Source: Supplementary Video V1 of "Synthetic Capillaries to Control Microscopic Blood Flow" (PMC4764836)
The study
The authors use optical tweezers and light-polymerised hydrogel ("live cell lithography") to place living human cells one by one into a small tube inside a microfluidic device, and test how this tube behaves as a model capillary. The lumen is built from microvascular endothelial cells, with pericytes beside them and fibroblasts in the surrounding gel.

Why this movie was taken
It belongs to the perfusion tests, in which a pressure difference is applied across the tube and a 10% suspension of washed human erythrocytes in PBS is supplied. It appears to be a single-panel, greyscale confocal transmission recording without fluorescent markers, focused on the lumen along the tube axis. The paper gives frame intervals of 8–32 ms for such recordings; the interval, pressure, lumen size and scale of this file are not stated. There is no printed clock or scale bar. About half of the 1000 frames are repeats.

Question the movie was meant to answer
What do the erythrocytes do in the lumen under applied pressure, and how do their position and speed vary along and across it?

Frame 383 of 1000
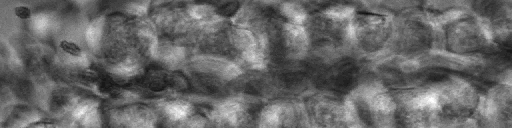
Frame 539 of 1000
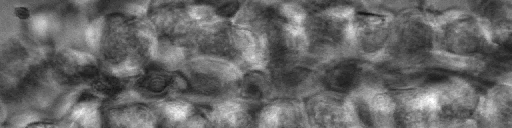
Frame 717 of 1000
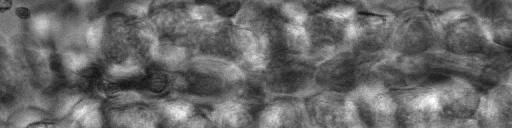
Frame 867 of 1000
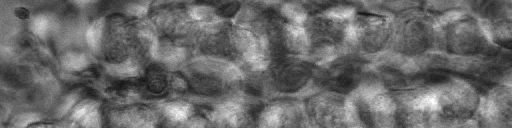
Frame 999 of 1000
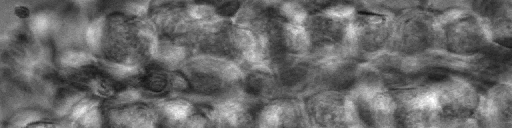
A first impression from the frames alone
One red-cell-sized body settles in the throat and stays, while approach flow drops by about a third without plugging. Seen: the site shows only elongated, striated shading to frame 314. A round, dark-rimmed body is there by frame 343 and remains to 999. The notes place its arrival at frames 315–321 and measure off-axis approach flow falling from about 17 to 11 pixels per two-frame step from about then. Known: in viscous flow one body in a narrow segment can add much of the total resistance. Inference: one caught erythrocyte acts as a stable partial valve that bypassing cells neither dislodge nor build into a plug. An alternative is reversed cause: flow fell first, and slower traffic let a cell settle or unmasked a body already there.

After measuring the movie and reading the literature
A stuck red cell, no clear flow drop
In one artificial capillary, one red-cell-sized body really does lodge just inside the mouth and stay, but no drop in approach flow can be tied to its arrival: flow falls later and unevenly over the recording, and it is also shaken by two bursts of rigid movement of the whole field.

The limits come first. The movie has no pressure log, no measurable downstream speed and one focal plane, so whether a lodged cell alters resistance cannot be tested directly. There is one lasting event in one movie.

That event is real. Between frames 315 and 321 a dark-rimmed, red-cell-sized body stops just inside the mouth of the tube. Earlier averages lack its rim. After frames are registered, the rim stays within three pixel rows to near the end. Its look shifts from cap to rings without a jump, so exchange for another cell is unlikely, though overlying cells leave gaps.

It was not the first cell there. Four earlier arrests were brief, so 1 of 5 lasted. Cells crept through this spot before and after, at roughly 2.5 px per step by eye, while the approach moved at 10-18. That most cells bypass it in another plane is inference.

The proposed flow drop does not fit well. Speed is lower after frame 317 than before, and a plain step is negative in all six series (pooled -2.35 +/- 0.75 px). But speed was already low at 101-240, recovered at 241-317, and its means were 16.9 and 16.4 in the two ringing cycles after arrival against 15.1 before; medians there were 14.0 and 11.5 against 14.0. With a trend allowed the pooled step is +0.6 +/- 1.3, and 24 of 34 arbitrary positions give a step at least as low. Trend beats step pooled and on axis; off axis and low cannot choose. None of four earlier arrests, and neither of two further along, slowed flow on arrival, though samples are few. A third-size cut is unlikely; a small one is open.

The first reader also missed a disturbance. All four regions swing together in two large damped bursts from about 325-335 and about 725. Blood speed swings with both, correlation -0.77 and -0.95, but only 0.06 to -0.52 in calmer windows. The image moves under 1 px vertically per step, so real flow changes. If each distinct frame is 20 ms, the period is about 0.4 s. Knock, table or pressure ringing are all untested. V2 and V4 show no such swings. Short comparisons around frame 317 are therefore unsafe.

The perfusion text, Figures 4 and 5, and the supplement parts read report none of this. Nearest opened papers show many captured cells slowing red-cell traffic and lingering cells leaving haematocrit partitioning unchanged. What is left is one lodging without an identified consequence.

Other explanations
1. Stable partial valve (first reader). For: plain before/after fall (-2.35 +/- 0.75 px) and the neck change near 325. Against: a 5 px loss lies about 3 or more SE from the trend-adjusted step in pooled, on-axis, off-axis and upstream-neck series, though only about 2 SE in the low region; the neck result disappears (-0.2 +/- 0.75) when the region ends short of the body and frames are registered; 0 of 6 other arrests slowed flow on arrival. A third-size effect about 0.05; a smaller one about 0.25.
2. Flow fell first, letting the cell settle. For: a slow spell at 101-240. Against: 241-317 was fast again. About 0.1.
3. A knock, table movement or pressure step caused the arrest. For: a large burst follows within about 10-20 file frames. Against: the body is at rest before the first large swing; a similar burst at about 725 does not dislodge it. About 0.15 for the arrest. As the source of the speed swings an outside disturbance is about 0.85; which kind is untested.
4. Focus shift unmasking a body already there. Against: a dark streak creeps in from x about 140 at about 305 and stops at 319. About 0.05.

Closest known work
Nearest opened: PMC5430922 (selected passages): many erythrocytes held by antibody on a microchannel wall slow later red cells relative to plasma. Same: caught cells and slowing of traffic. Different: many specific captures, slowing shown. PMC11480766 (selected passages): erythrocytes lingering at a microfluidic bifurcation, 10% reservoir haematocrit, no influence on local haematocrit partitioning. Same: brief stops without a local effect; different geometry and readout. Abstract openings only: PMC9803713 (discontinuous clogs of rigid particles), PMC13334891 (capillary stalling), PMC7231304 (pump vibration makes microfluidic flow unstable). Left as new: one lasting arrest in a hand-assembled, cell-lined capillary with flow continuing; no mechanism.

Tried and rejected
Plain change-point tests gave very small p values at 323-367 in three regions and 635 in the low one; rejected as proof because samples are autocorrelated and no trend was allowed. Free single changes placed the fall at 411 (pooled, off axis), 379 (on axis), 607 (low) and 325 (neck including the body). Correlation inside the tube locked onto zero shift, so downstream flow was unmeasurable. The neck beside the body is biased to zero (36% of shifts within 2 px before, 54% after). Adding -5 px to the fitted series only checks arithmetic in a linear model and is not an independent power test. First drift script failed and was replaced.

